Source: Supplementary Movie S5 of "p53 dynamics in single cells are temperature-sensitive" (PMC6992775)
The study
The authors film a fluorescent p53 reporter in thousands of single human A549 lung carcinoma cells, kept at temperatures from 33 °C to 41 °C, with or without 10 Gy X-ray irradiation, and ask whether temperature affects the p53 response to DNA damage.

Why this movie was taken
It is one of a set of ten covering the tested temperatures. The caption gives no condition and no label is seen in the frames examined. From the order in which the movies are cited, it is probably a 37 °C movie; whether the cells were irradiated or are the untreated control is unsure. Cells stably express p53 fused to mVenus (most likely the green signal here; the paper shows p53 in green) and an H2B-mCerulean nuclear marker, not evident in the frames examined. Single panel, widefield, 20× objective. The paper states one image every 15 min, so 97 frames span about 24 h. No scale bar or clock is seen.

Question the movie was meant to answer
How does the p53 signal in individual cells behave over about a day in this condition?

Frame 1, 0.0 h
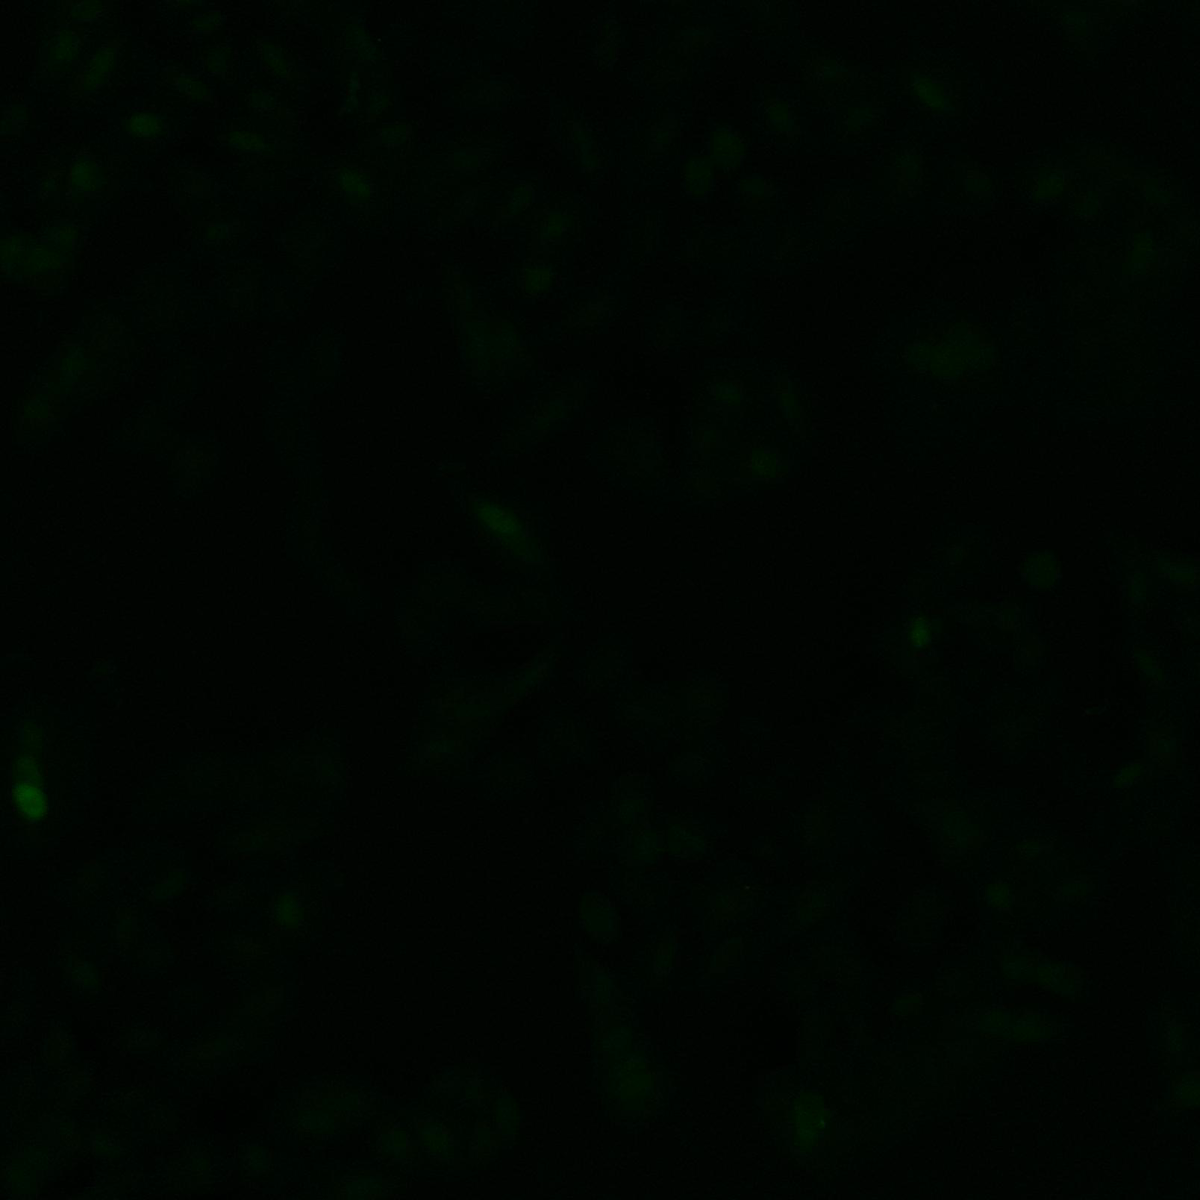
These A549 lung carcinoma cells keep wild-type p53 and also carry a p53–mVenus fusion, so the signal reports how much p53 protein each cell holds, set by the balance of synthesis and destruction. In unstressed cells, the ubiquitin ligase MDM2 sends p53 to the proteasome within tens of minutes. DNA double-strand breaks activate ATM, which phosphorylates p53 and MDM2 and lets p53 build up in the nucleus. There p53 switches on MDM2 and the phosphatase Wip1, which pull it back down. In other studies this delayed negative feedback produces pulses about 5–6 h apart, and undamaged cells pulse sporadically. The experiment asks whether temperature changes those dynamics.

At the start, p53 is low in nearly the whole population: most cells barely rise above background, as expected when MDM2 keeps turnover fast. A few cells hold more, with signal concentrated in compact ovals that are probably nuclei, the clearest next to a fainter extension that may be its own cytoplasm or a neighbour. These could be spontaneous pulses, or cells that simply express more reporter; one frame cannot separate them. Low p53 now fits both an untreated culture and one irradiated too recently to have responded.

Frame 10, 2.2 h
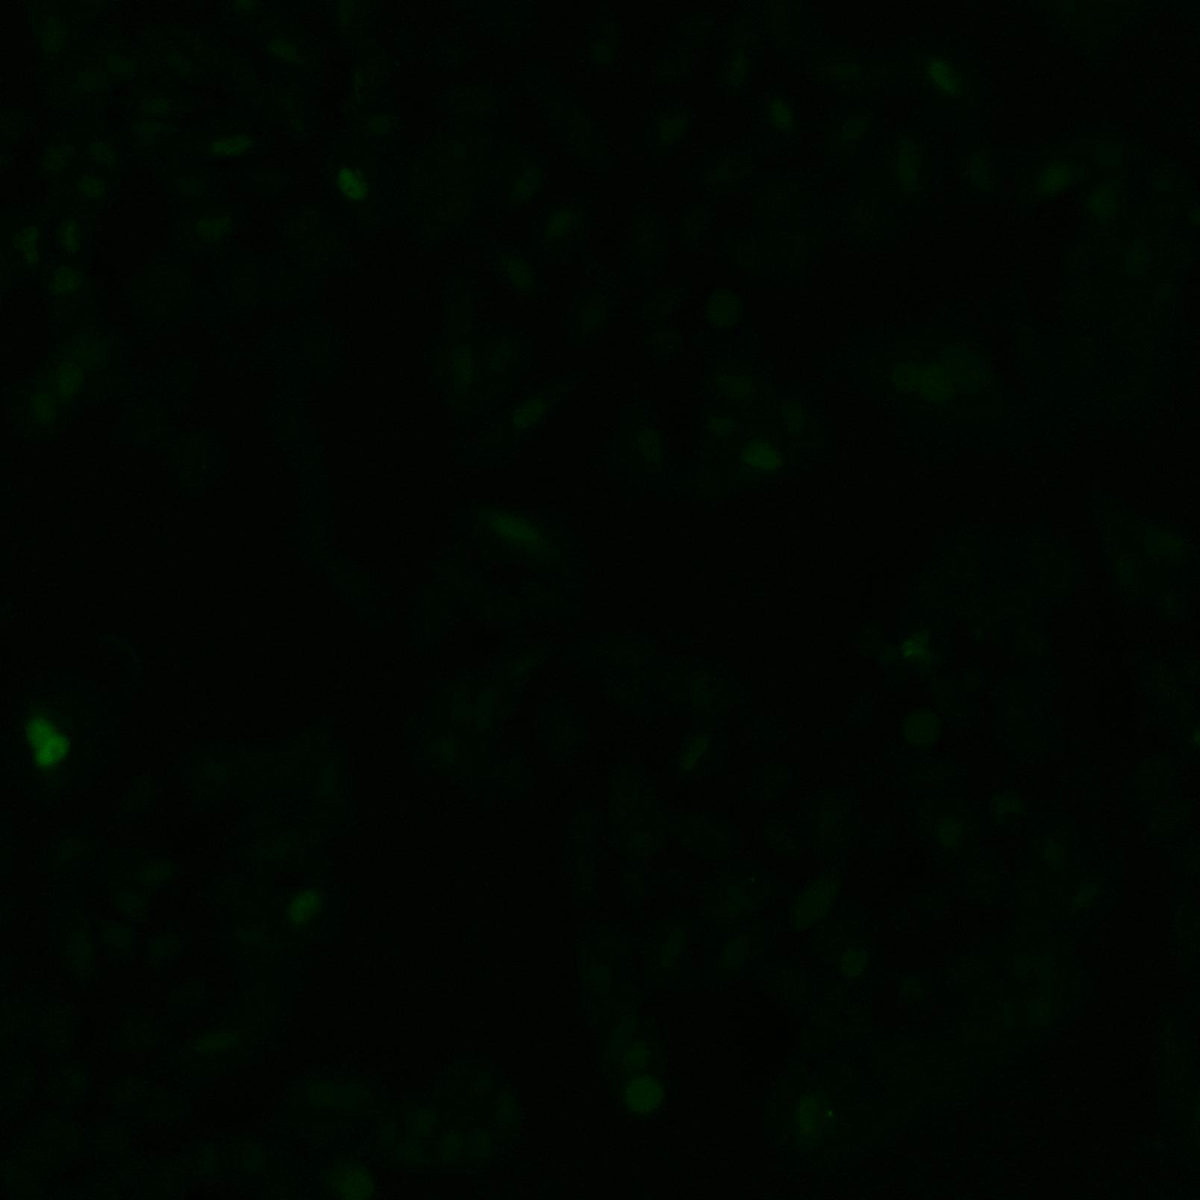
Most cells still hold p53 low, and those that change do so out of step: one nucleus among the upper cells and one near the lower left brighten modestly, while the elongated central cell fades slightly. In the study's companion movies S4 and S6, most nuclei brighten together and peak near 3 h, as expected after 10 Gy. The lack of a shared rise here therefore leans toward an untreated culture.

A large cell at the right runs what looks like a spontaneous p53 pulse. Its smooth, clustered nuclei lie within one faint, spread cytoplasm, so it is probably multinucleate. Their total signal roughly triples by 1.5 h, then falls steeply by 2.2 h. In other studies proliferating cells often pulse without added damage (PMC3906995).

The brightest pair moves as a unit and gains signal, mainly from about 1 h on. Its fainter extension has nearly caught up, so it is probably a second nucleus, in a neighbour or a binucleate cell, rather than cytoplasm. This fits p53 accumulation, although cell thickening would also raise a widefield signal.

Several cells round into smooth discs and divide: upper-left cells split by 0.8, 1.5 and 1.8 h, and a lower-right cell by 1.2 h. Reporter fills these discs, probably because the nuclear envelope has broken down. Continued mitosis argues against recent heavy irradiation.

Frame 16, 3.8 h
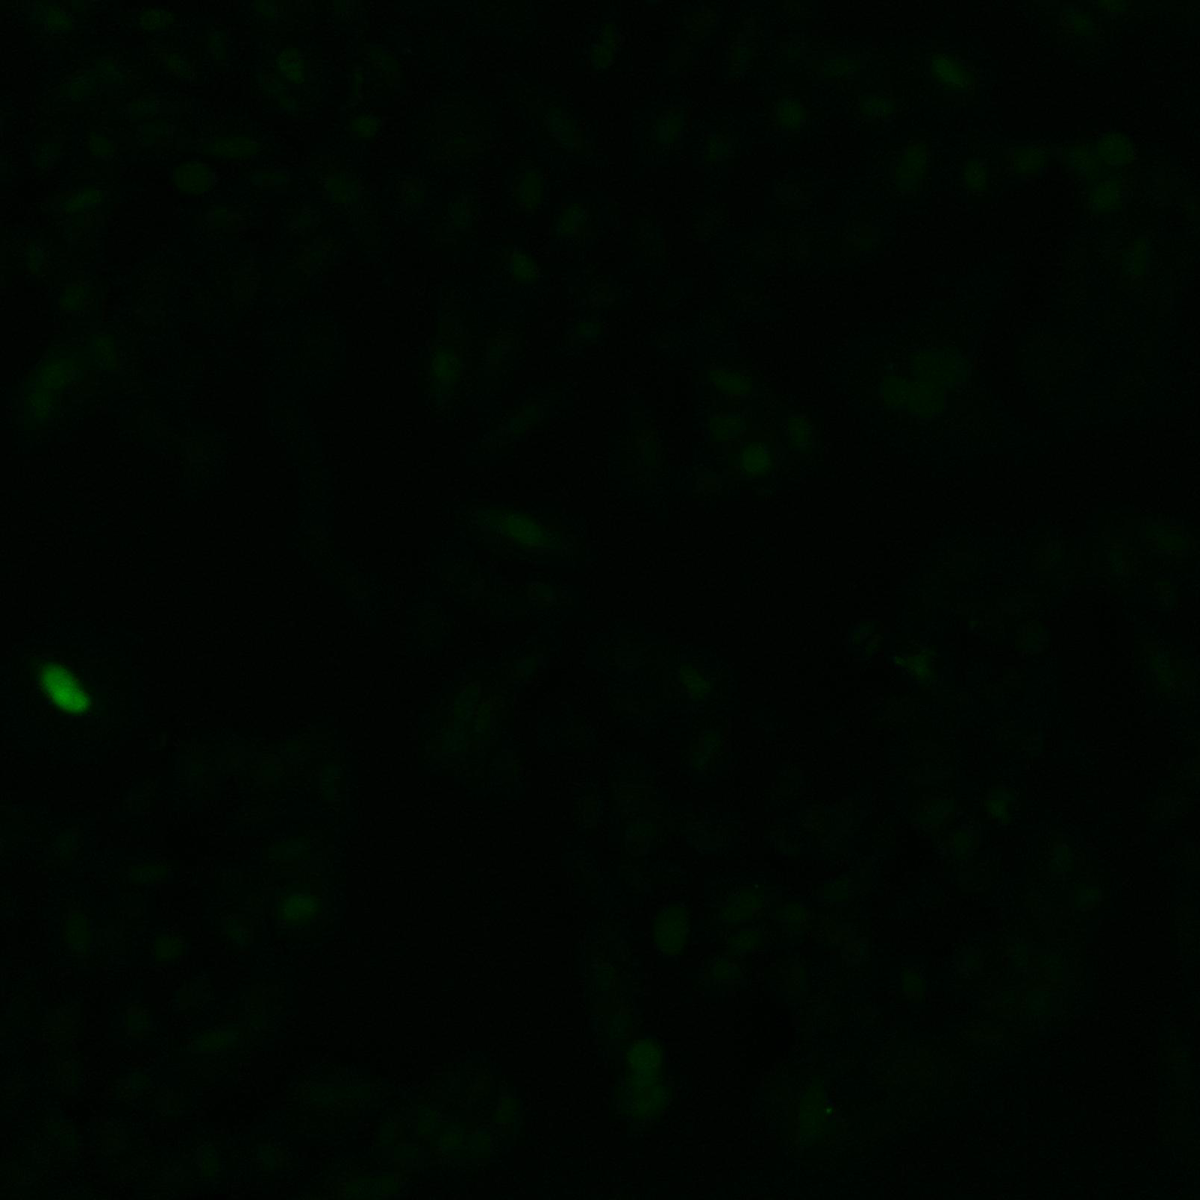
P53 stays low across the population to nearly 4 h, and no shared wave appears. The upper nucleus that brightened earlier fades within about an hour, and the lower-left one dims slightly, as expected if brief rises are cleared by MDM2-driven degradation. The large multinucleate cell completes its pulse: its nuclei fade together to about their starting level by 3.0 h, then begin to brighten again. Falling in step is what nuclei fed by one cytoplasm should do.

The brightest pair holds roughly level until 3.0 h, then gains p53 reporter fast, its total nearly doubling by 3.8 h. Its two ovals slide together into one smooth oval, so they may be two overlapping nuclei or one lobed nucleus. Overlap or compaction concentrates a widefield signal without raising its total, so most of the gain is probably p53 accumulation.

The rounded cell near the lower edge becomes two adjoining bodies by 2.5 h, probably a division, and an upper-right cell seems to round up and split similarly between 2.8 and 3.2 h. Ongoing division argues against a recent 10 Gy dose, which usually arrests cells in G2, and favours the untreated control.

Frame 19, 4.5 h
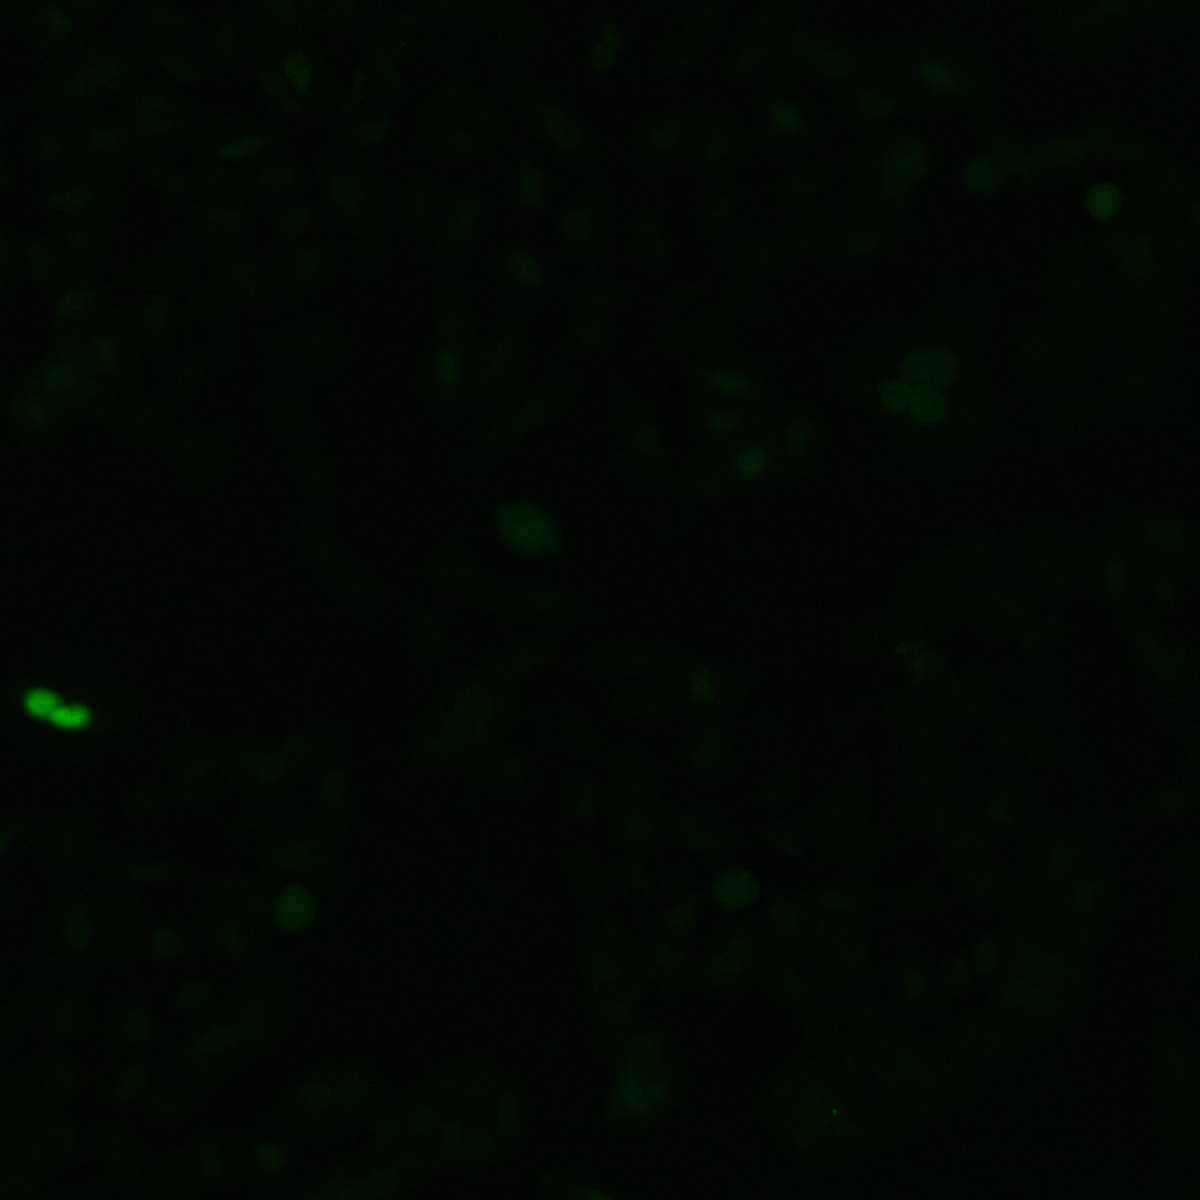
Several cells now seem to be entering mitosis. The lower-left cell that brightened earlier turns from a compact nucleus into a smooth, larger disc by 4.2 h, and the elongated central cell rounds up abruptly between 4.2 and 4.5 h. Discs also appear at the upper right and lower centre. When the nuclear envelope breaks down, nuclear p53 would spread through the rounded cell, so these fainter discs need not mean p53 loss. Detachment remains possible, but repeated rounding further favours an untreated culture, and most of the population still holds p53 low.

The brightest body separates into two ovals. Its middle is brightest at 4.0–4.2 h, as expected where two nuclei overlap. One faint cytoplasm surrounds both with no visible border, so a binucleate cell is somewhat likelier than two neighbours. Both ovals stay compact and bright, so this does not look like mitosis. Their total signal grows by about half even as they part, so p53 is probably still accumulating.

The large multinucleate cell climbs into a second pulse, its nuclei about doubling in total signal over this interval.

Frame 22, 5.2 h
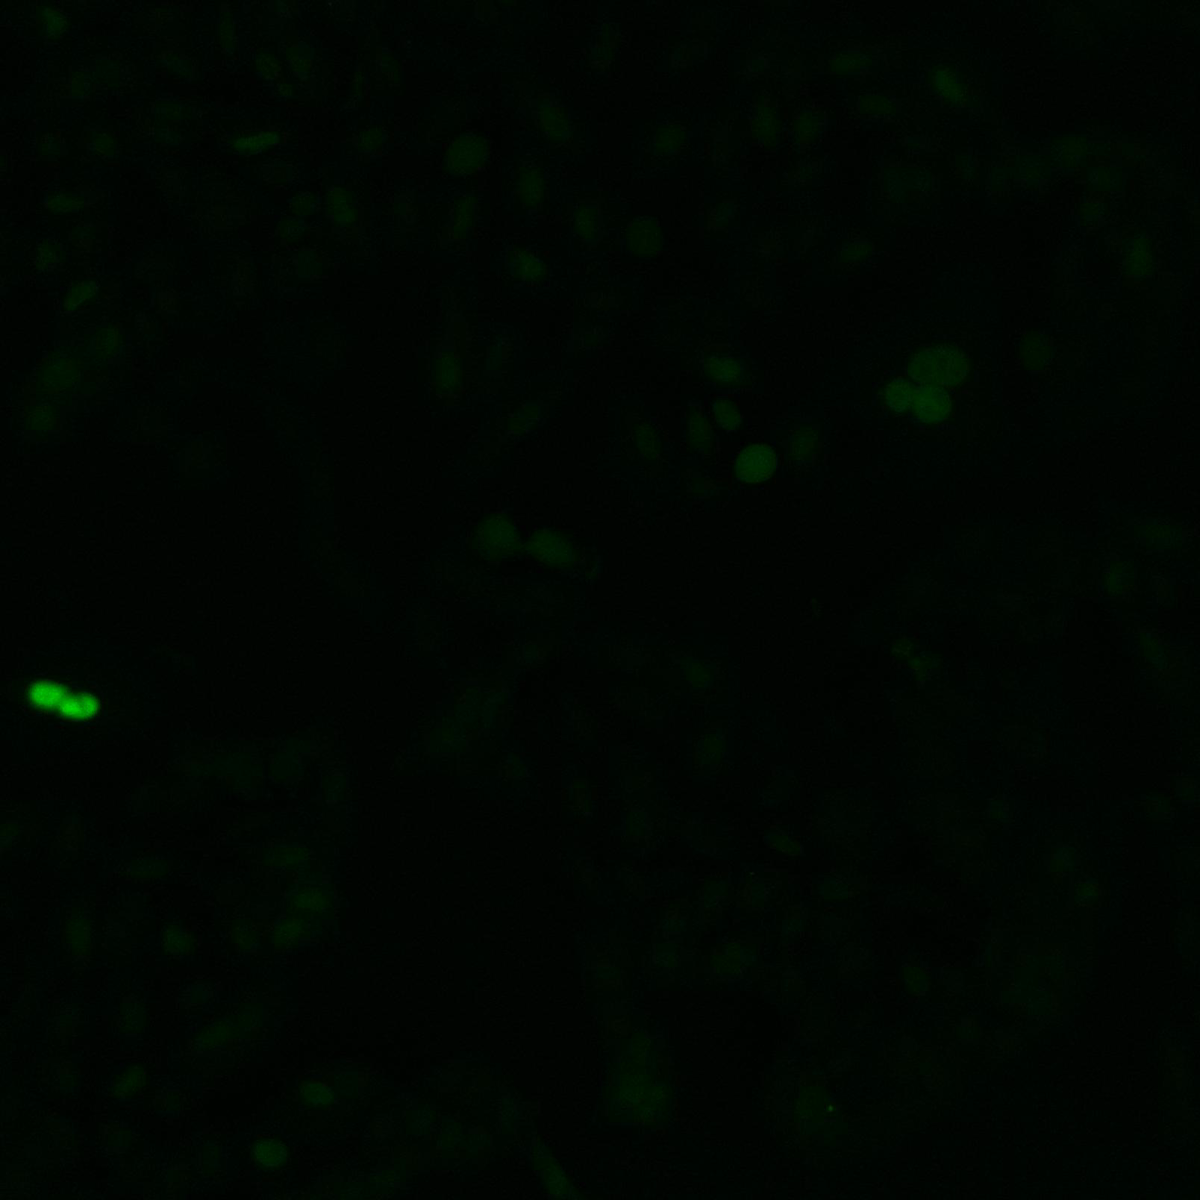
Mitosis is running to completion: four of the rounded cells split into paired daughters. The lower-left, lower-centre and upper-right discs each become two bodies by 4.8 h, and the central cell divides by 5.0 h, roughly half an hour after rounding, its daughters moving apart by 5.2 h. This settles these discs as mitotic rather than detaching cells. So many divisions near 5 h make a working G2 checkpoint block unlikely, strengthening the case for an untreated culture. The daughters show no p53 surge; the lower-left pair grows fainter, probably as the cells flatten and p53 returns to small nuclei.

The bright pair keeps gaining reporter while staying together, so p53 is probably still accumulating there, beyond the course of a typical pulse. The darker notch inside one nucleus may be a nucleolus or a fold. If this is one binucleate cell, failed cytokinesis could explain it: in A549 cells, blocking cytokinesis makes the PIDDosome activate caspase-2, which cleaves MDM2 and stabilises p53 (PMC5287111). That remains a guess; high reporter expression is an alternative.

The multinucleate cell's nuclei also keep brightening, its second rise now higher than the first.

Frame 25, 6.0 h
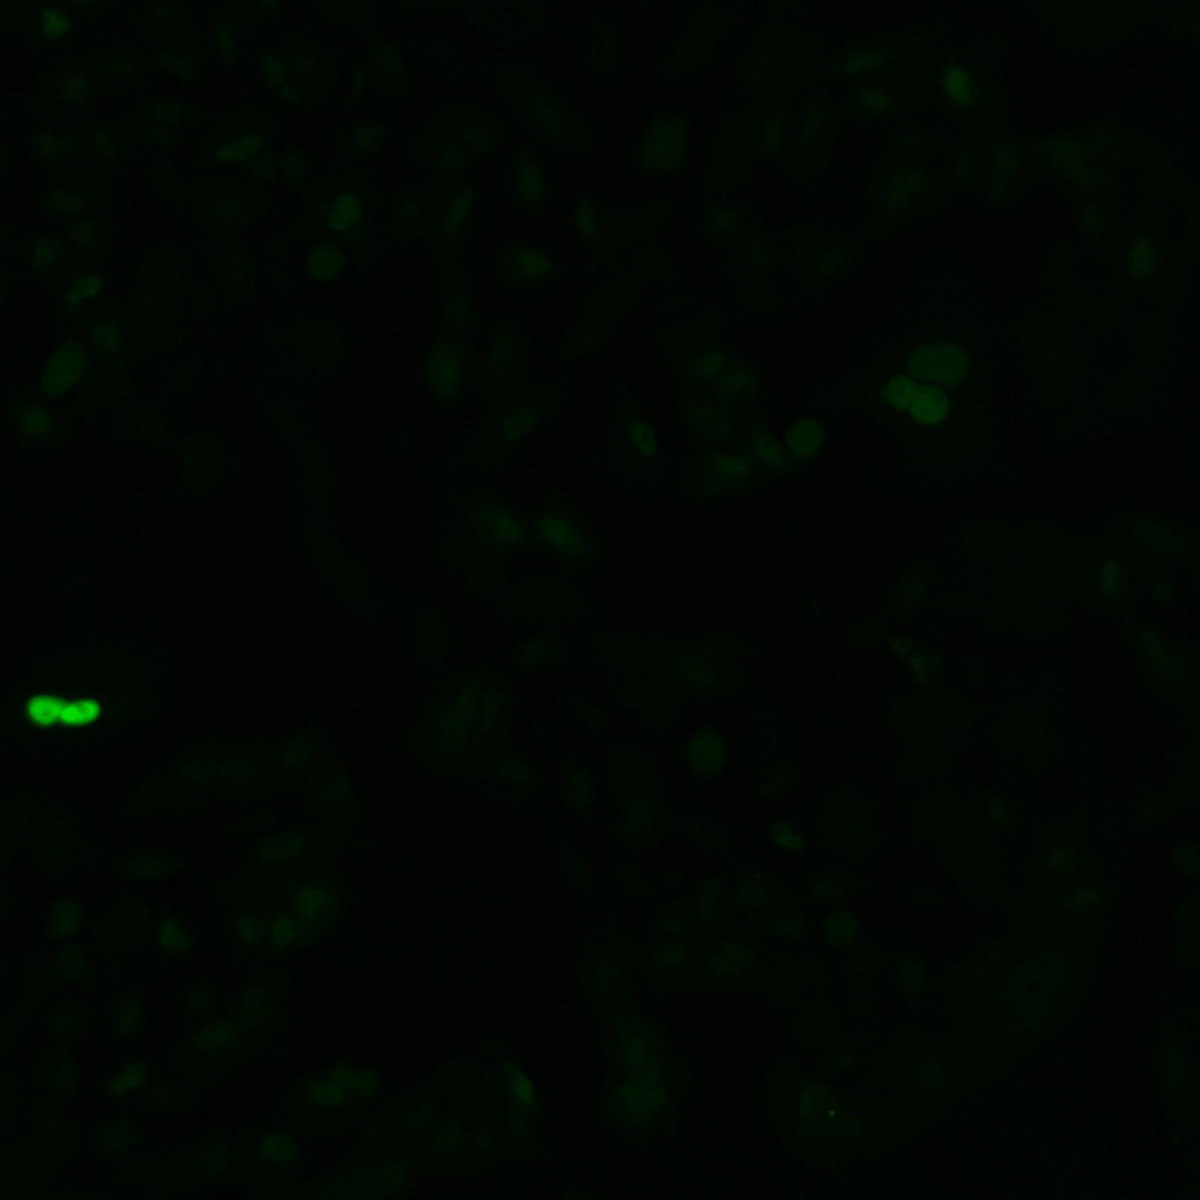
The culture keeps proliferating while p53 stays low. In the upper-centre group, one rounded cell divides by 5.5 h; its neighbour above swells into a disc by 5.5 h and forms two small daughters by 5.8 h. A faint cell near the left edge rounds by 5.8 h and is split at 6.0 h. The daughters fade within about half an hour, and the earlier central pair spreads and dims, so mitotic exit brings no p53 surge here. Rounding thickens cells, so their brief brightness need not mean more p53. Six hours without a shared pulse or a halt in division further favours the untreated control.

The bright pair still gains reporter, about 15% over this interval, but more slowly than before, so degradation is probably catching up with synthesis. Darker patches now lie inside both nuclei, making nucleoli that exclude p53 more likely than a fold. The brightest zone sits beside their junction, where overlap probably adds signal. The pair tilts but stays joined, with no sign of mitosis, consistent with p53-mediated arrest but not proof of it.

The multinucleate cell reaches a second p53 peak at 5.5–5.8 h, about 4 h after its first, near the spacing of p53 pulses in other studies.

